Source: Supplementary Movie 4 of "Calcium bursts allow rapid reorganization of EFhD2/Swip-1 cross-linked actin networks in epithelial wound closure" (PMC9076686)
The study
The authors examine the EF-hand protein EFhD2/Swip-1 in Drosophila macrophages, pupal epidermis and mouse melanoma cells, and use purified proteins to test how it acts on actin filaments, with and without calcium.

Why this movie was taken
It is a first comparison of Drosophila Swip-1 with its human counterpart and two other known actin-binding proteins, all without calcium. There are no cells: purified rabbit muscle actin (1 µM, 10% labelled with ATTO488, shown in white on black) polymerizes in a flow chamber and is filmed by TIRF microscopy, which shows fluorescent filaments near the glass. Four panels, labelled in the frames: top left, 1 µM Drosophila Swip-1; top right, 500 nM human EFhD2; bottom left, 500 nM human α-actinin (α-actinin4); bottom right, 500 nM human fascin. Note that Swip-1 is at twice the concentration of the others. There is no actin-only panel. The clock (min:sec, bottom left) runs from 00:00 to 19:21 over 130 frames, about 9 s apart. Scale bar at bottom right; its length is not given in the available description (15 µm in related movies).

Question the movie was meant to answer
How do actin filaments become arranged as they assemble with each of the four proteins, and do the arrangements differ?

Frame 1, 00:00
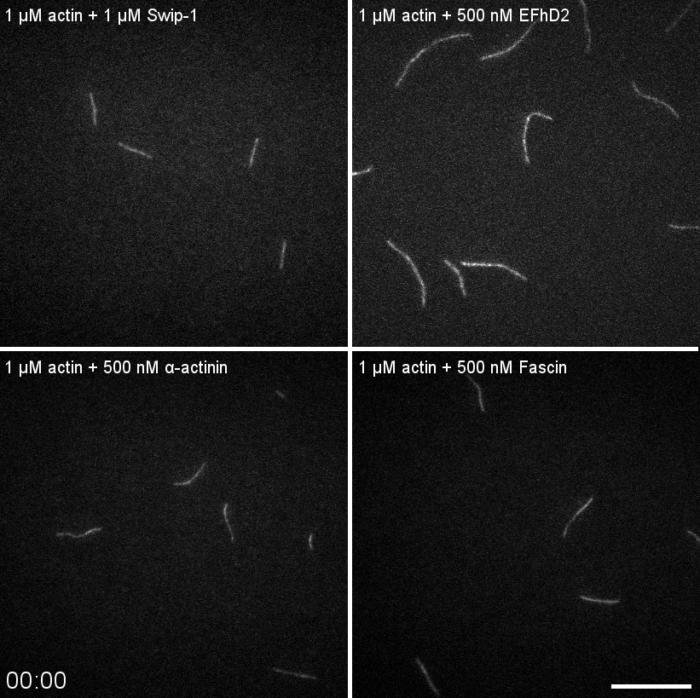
Purified actin is assembling here without a cell. ATP-actin monomers form nuclei slowly, then extend them mainly at the fast-growing barbed ends, and the labelled subunits make each filament visible near the glass. A crosslinker has to hold two filaments at once. From other work, α-actinin does so as a long antiparallel dimer, allowing loose bundles and networks, whereas fascin is a compact monomer with several actin-binding sites that packs filaments into tight, parallel bundles. Swip-1 and EFhD2 carry EF-hands and a coiled coil that probably lets them dimerize. The test is whether, without calcium, they crosslink growing filaments, and into which architecture.

At present actin is in early elongation in all four mixtures. The filaments are sparse, mostly separate and uniformly dim, as expected of single filaments, so crosslinkers have few partners to join. Even the close pair with EFhD2 shows no clear bundling. Filaments with EFhD2 are already more numerous and longer, while those with Swip-1 are short and nearly straight. The EFhD2 lead could reflect a later start of filming, more nucleation or better surface capture; without an actin-only panel, it cannot be credited to the protein. Filaments this long also suggest that polymerization began before clock zero.

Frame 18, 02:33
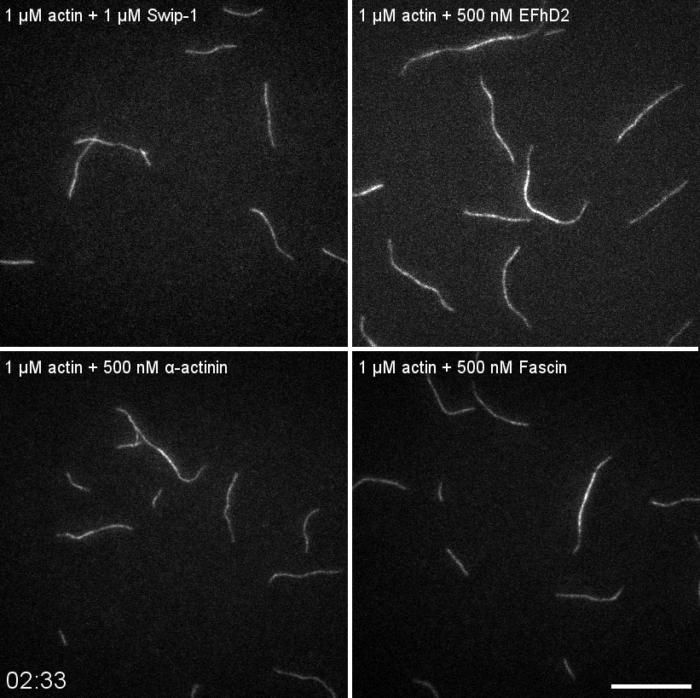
Elongation is now bringing filaments into contact, and the first crosslinks appear in all four mixtures. Actin lengthens at broadly similar rates in each: with α-actinin, the filament at the left holds one end still while the other advances, consistent with barbed-end growth. The early EFhD2 lead is therefore probably a head start rather than faster elongation. Filaments still bend and drift, and this thermal searching lets them meet.

With fascin, one filament brightens along much of its length by 00:54 and stays so, as if a partner has zippered alongside. EFhD2 joins two filaments end to end: their tips cross at 00:36 and lie in a common line by 00:45. It then forms a bright arc by 01:39 that persists while it changes shape. Swip-1 holds two filaments at an angle from 01:30, having left a gap between them at 01:21. α-actinin links filaments by 02:06, leaving a short bridge beside a brighter overlap.

Persistence favours crosslinking over chance crossing, so both Swip proteins probably bridge actin without calcium. With so few contacts, architectures cannot yet be ranked.

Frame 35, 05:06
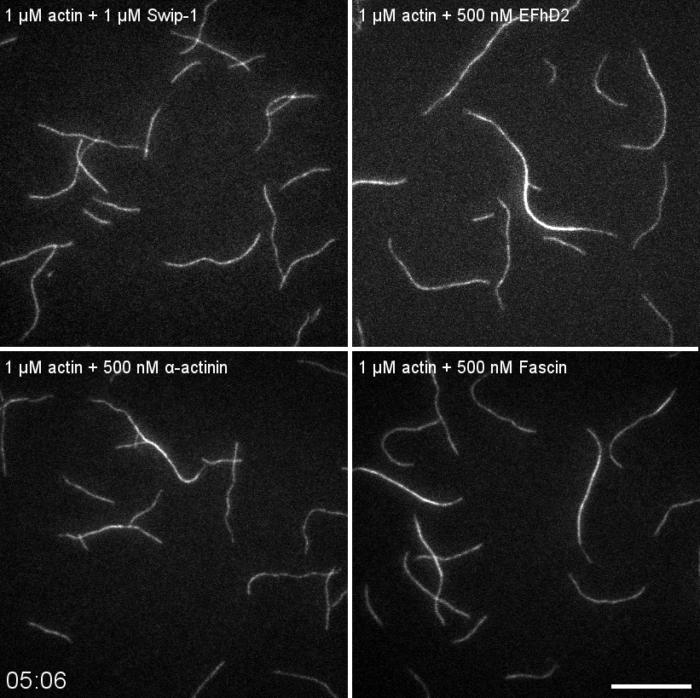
Crosslinkers are now converting chance encounters into lasting assemblies, and EFhD2 shows the steps most clearly. Two filaments join its bright arc. One meets it from above by 03:27, through its lower tip. The other had touched the arc at 02:42 and was free again by 03:00; it returns by 03:54, and its tail projects below the arc at 03:54 and 04:12, shortens at 04:21 and is gone by 04:30 as the arc brightens. By 05:06 the upper filament also runs smoothly into the bundle. First bridges can therefore let go, but once further bridges zipper the pair together the binding probably pays the cost of bending.

Swip-1 mostly holds filaments at angles: its original junction gains branches, and a V formed by 03:09 persists, with little shared brightening. α-actinin keeps its short bridge, strengthens the adjoining overlap and adds angled links. Fascin maintains its bright bundle and gains another: two dim filaments cross at 03:09, and at 03:18 a single bright strand lies near their place, so they probably zippered, although a ready-made bundle arriving from solution is not excluded. Yet fascin filaments also cross at angles, so geometry does not yet separate the proteins.

Continued growth and new arrivals are raising the number of contacts.

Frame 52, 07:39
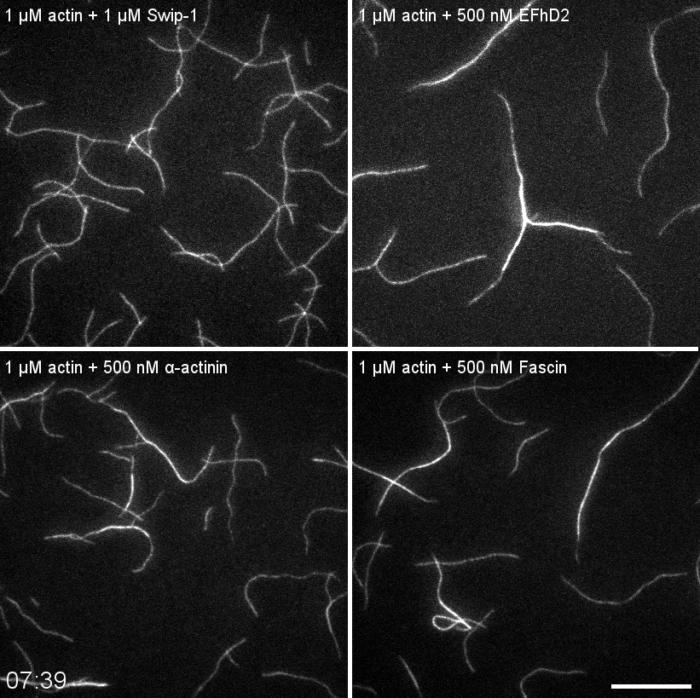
The mixtures are starting to diverge, with Swip-1 building a network while EFhD2 and fascin mainly align actin. Swip-1 links its growing and arriving filaments into an almost continuous mesh, including star-like nodes on the right. Most strands stay dim, and some partners cross twice, leaving open eyelets, so they do not zipper readily. Swip-1's doubled concentration and denser filaments could contribute, but would not by themselves explain weak bundling.

EFhD2 captures another filament at its curved bundle by 05:15. That filament zippers into a bright lower arm by 05:51, making a three-armed junction, which straightens further by 07:39, probably as zippering along each arm pulls slack inward.

Fascin zippers fastest: two dim, touching filaments at 05:15 are one bright, S-shaped strand by 05:24, which rests across the left bundle at an angle. Another filament meets the right bundle by 05:33, and the pair aligns into one long bundle by 06:00. A further assembly folds into a loop by 06:45 that persists, probably because its tail is crosslinked back onto it. α-actinin does both, keeping angled links while gaining a bright strand between two assemblies at 07:12, too suddenly for growth.

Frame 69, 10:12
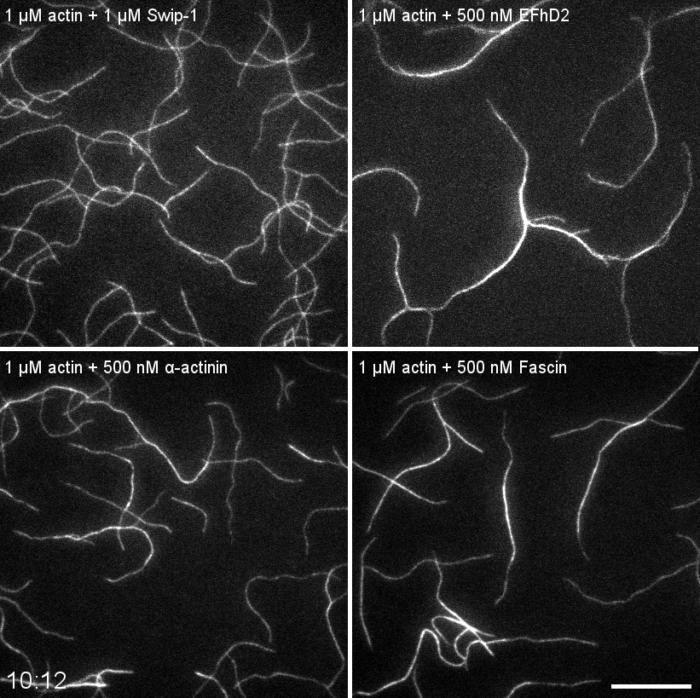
EFhD2 is now joining separate assemblies into one framework of few, thick strands. By 08:06 the junction's lower arm has caught the tip of a neighbouring branched filament; the overlap is bright and the two form one smooth curve. The opposite arm also links to filaments beyond its tip. The lower arm bends as it joins, so the earlier straight shape was not a settled tension balance. The three-way node persists, so EFhD2 supports branching junctions as well as alignment.

Swip-1 instead gains strands and crossings: its mesh fills in, but most strands stay dim, with little zippering even as contacts multiply.

Fascin zippers a fairly straight bundle in view: a single dim filament at 08:06 is met by a second from above at 08:24, the two form a fork whose shared stem is bright at 08:33, and the fork has closed by 08:42. Beside its loop, a dim forked filament brightens between 09:00 and 09:09 as a curved strand reaches across to the loop, with more curves by 09:18. The new length is too great for growth, so a partner probably settled from solution. Fascin also retains angled crossings. α-actinin largely preserves its mixed bundles and angled links while free ends lengthen.

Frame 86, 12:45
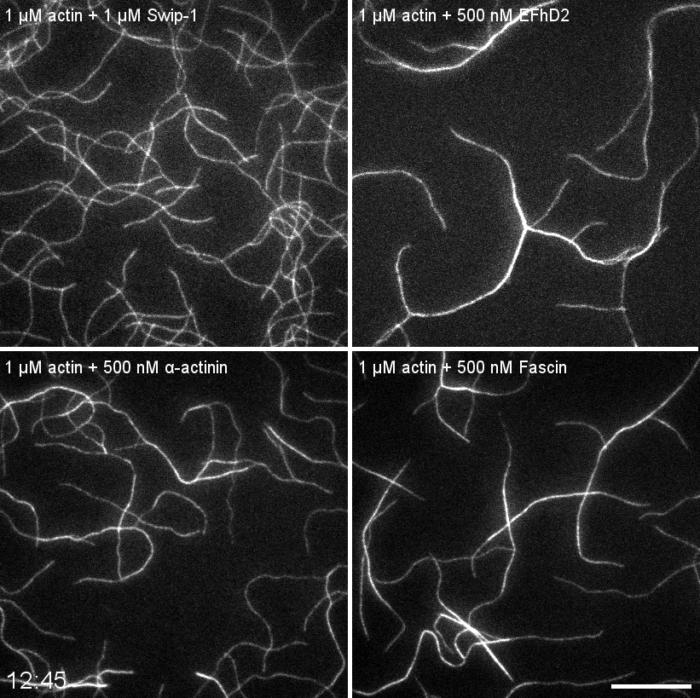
Crosslinking is now remodelling existing links as well as adding new ones. With fascin, the S-shaped strand joining two assemblies gives way between 11:51 and 12:00. The upper side is then straighter, so the bend probably stored strain that a few bonds could not hold; the strand unzipped or broke. The released lower piece folds against the filament to its left by 12:18, and that strand brightens. A long bright bundle also appears at 12:09 across the middle bundle and reaches the right one by 12:18, too fast for elongation, so it probably arrived preassembled. It keeps its angle, as stiff bundles would be hard to realign.

EFhD2 keeps zippering: one leg of the lower fork folds into the arm by 10:57, leaving a smoother, brighter strand. The three-way node persists while a side filament growing from it lengthens without folding in, and a free filament is caught by the strand beneath the right arm by 12:09.

Swip-1 thickens its mesh instead, and a ring-like tangle forms on the right by 12:18, mostly from dim, crossing filaments. α-actinin remains mixed, gaining a bright strand at its bend by 10:39 alongside angled links.

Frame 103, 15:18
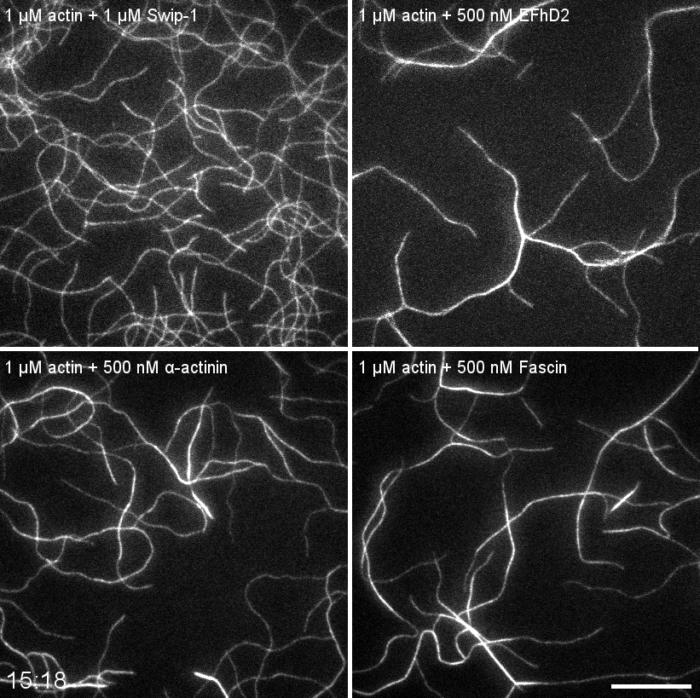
Crosslinking is now building larger frameworks, but links remain exchangeable and alignment is incomplete. With EFhD2, a filament held by the strand beneath the right arm keeps that link through 15:00; at 15:09 its other end has joined the arm's bundle and the old contact is gone. Bridges there probably let go singly while others hold. That bundle also opens into looser strands, and the filament at the node lengthens without zippering, so EFhD2 alignment is not inevitable. At upper right, a branch filament's tip is caught by the curled tail of its neighbour by 13:48, closing a loop.

Fascin joins its left and upper assemblies by 13:48, through a bright strand that lengthens abruptly at 13:21 from the junction where the earlier link had parted. That is too quick for growth; the folded-back piece probably swung out again, or a new strand settled there. Crossings gather into a star around its bright bundle, so fascin does not only align.

α-actinin captures a thick piece from 13:57, fixes it to its bend by 14:15, and gains another below by 15:18. Swip-1's mesh fills in further, its ring persisting and most strands still dim.

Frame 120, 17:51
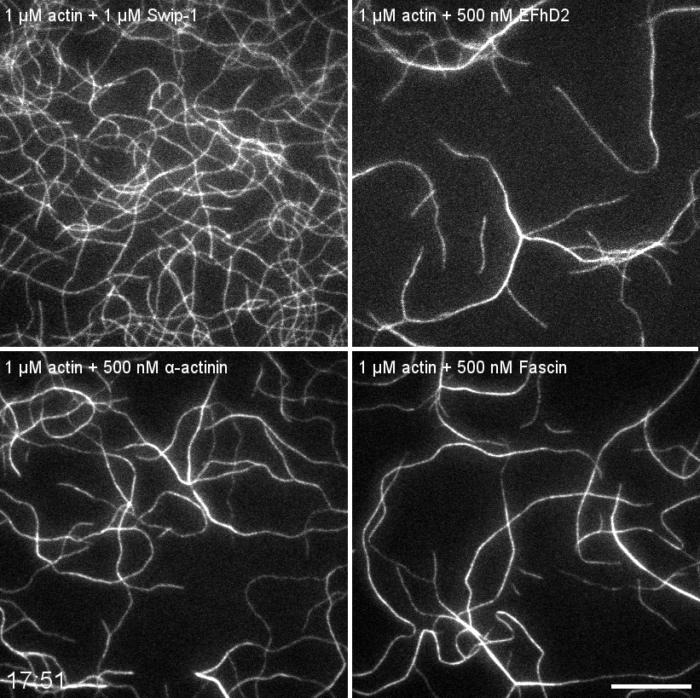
Swip-1 is now crowding parts of its mesh into bright convergences, near the centre from 16:12 and toward the upper right by 17:51. Some strands run alongside one another there, yet they stay splayed and the ring persists. Rising filament density probably brings enough neighbours together for local alignment, while overlap in a crowded TIRF field adds brightness. Away from crossings, only about 8% of strand length clearly exceeds single-filament brightness at 17:51, against about 30% with EFhD2.

EFhD2 resolves its upper-right loop by zippering. From 15:54 to 16:12 the fork where the branch leaves its parent slides along the parent; by 16:21 the branch has let go of the curled tail and lies along the parent, whose lower stretch stays about 45% brighter, while the freed tail straightens. Many bridges along the parent probably outcompete the few at the tip. Near the right arm, the exchanged filament touches its old strand again by 15:36 and leaves the arm by 17:15. A short filament held at the upper arm lets go by 17:42. The three-way node holds throughout.

Fascin's short, thick piece swings and becomes a long curved bundle by 16:57, too fast for growth and so probably settling from solution; it crosses neighbours at angles. α-actinin's lower piece likewise extends into a long strand by 15:27, and forms a bright V with the adjoining loop.

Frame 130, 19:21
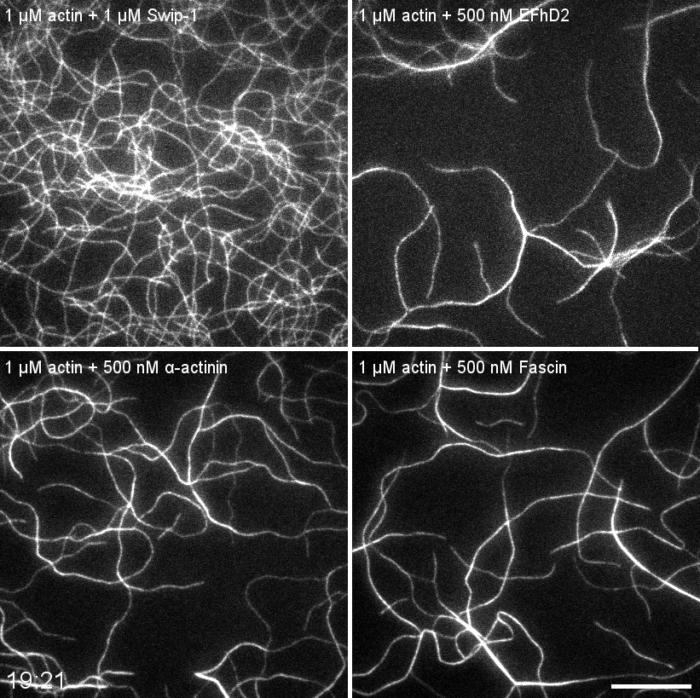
Swip-1 and EFhD2 are still reorganizing actin as the movie ends. Swip-1 gathers filaments left of centre into a second bright convergence from 18:18 and strengthens it through 19:21, while the upper-right one persists. Its strands brighten together but cross and stay splayed, supporting crosslinking of crowded neighbours without tight packing.

EFhD2 extends its framework: the node's side filament touches the upper-right filament by 18:27 and is held by 18:45, when a kink at the contact suggests a bridge that bears tension. The short filament that had come free is caught by the lower arm by 18:09, and on the left another strand closes a link to that arm by 18:36. The frayed right arm gathers into a star by 18:27 as a thick strand crosses it, so EFhD2 makes hubs as well as bundles.

α-actinin mostly holds its links while free ends lengthen. Fascin keeps its bundles and gains a bright strand crossing its left bundle by 18:09.

Both Swip proteins therefore appear to crosslink actin without calcium, but Swip-1's higher dose, unequal filament density and the missing actin-only panel prevent ranking their strength.

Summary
Actin monomers add to filament ends, and the longer filaments bend, drift and meet. A protein that grips two filaments can turn a chance contact into a lasting link. At 00:00 filaments are sparse and mostly single, and EFhD2's are already longer, probably from a head start. Persistent contacts appear in all four mixtures by 02:33, so growth supplies partners while crosslinking sets their arrangement.

EFhD2 zippers filaments into a smooth bundle by 05:06, forms a three-armed node by 06:00 and joins other assemblies by 08:06. Its framework keeps changing: a loop closes by 13:48 and is resolved by 16:21 as its branch zippers along its parent, and a star-shaped hub forms by 18:27. Swip-1 holds dim filaments at angles in a mesh by 07:39, which crowds into bright but splayed convergences from 16:12. α-actinin combines bundles with angled links. Fascin makes bright, long bundles, some visibly by zippering (05:24, 08:33), that also cross at angles; one strained connection gives way between 11:51 and 12:00.

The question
The movie answers partly. All four mixtures contain lasting filament contacts, so both Swip proteins probably crosslink actin without added calcium. The arrangements differ: Swip-1 gives a dense mesh of mostly single filaments, crowded in places at the end but not tightly bundled (10:12, 15:18, 19:21); EFhD2 gives a few thick strands joined at nodes (05:06, 10:12, 19:21); α-actinin gives mixed bundles and branching links; and fascin gives long, bright bundles with crossings (15:18, 19:21). EFhD2 looks closer to α-actinin than Swip-1 does, but this is a visual judgement. Dose alone probably does not make the difference: in the paper's companion calcium-free movies with 0.75 µM actin, Swip-1 still forms a mesh at 0.1 µM, and EFhD2 still forms thick strands at 1 µM. Bundling by EFhD2 without calcium contrasts with earlier biochemistry, in which human EFhD2 bound actin but lost bundling without calcium (PMC5156911). Unequal filament density, single fields and the missing actin-only panel still prevent ranking strength. Filament polarity and spacing are not resolved.

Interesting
1. Swip-1 starts with few short filaments yet ends with by far the densest field, about three times the traced length of EFhD2's, although total actin is equal. In the companion movie with an actin-only panel, both Swip-1 doses also gave about twice the filament length of actin alone after 5 min. Swip-1 might promote nucleation, or simply retain filaments near the glass; thick bundles also hide filaments in the other panels. The density rise is clear; its cause is uncertain. Pyrene-actin assembly assays would separate nucleation from capture.

2. EFhD2's three-way node persists from 06:00 to the end, while single-point contacts exchange: one filament drops a link at 15:09, and a short one leaves the upper arm by 17:42 and is caught by the lower arm by 18:09. The loop at upper right resolves when extended zippering wins over a tip contact (16:21). Durability may depend on how many bridges share the load, or on filament polarity. I am fairly sure of the difference, not the cause. Labelled EFhD2 would count bridges, single-molecule imaging would give their dwell times, and polarity-marked filaments would test orientation.

3. Fascin bundles seem to arise in two ways. Some zipper in view from two dim filaments (08:24 to 08:42), whereas other thick strands appear or extend faster than growth allows (12:09, 15:00 to 16:57), suggesting that they assembled in solution and then settled. α-actinin's captured pieces hint at the same. I am confident of the first and moderately of the second. Imaging deeper into the chamber, or washing out unbound filaments before filming, would test this.

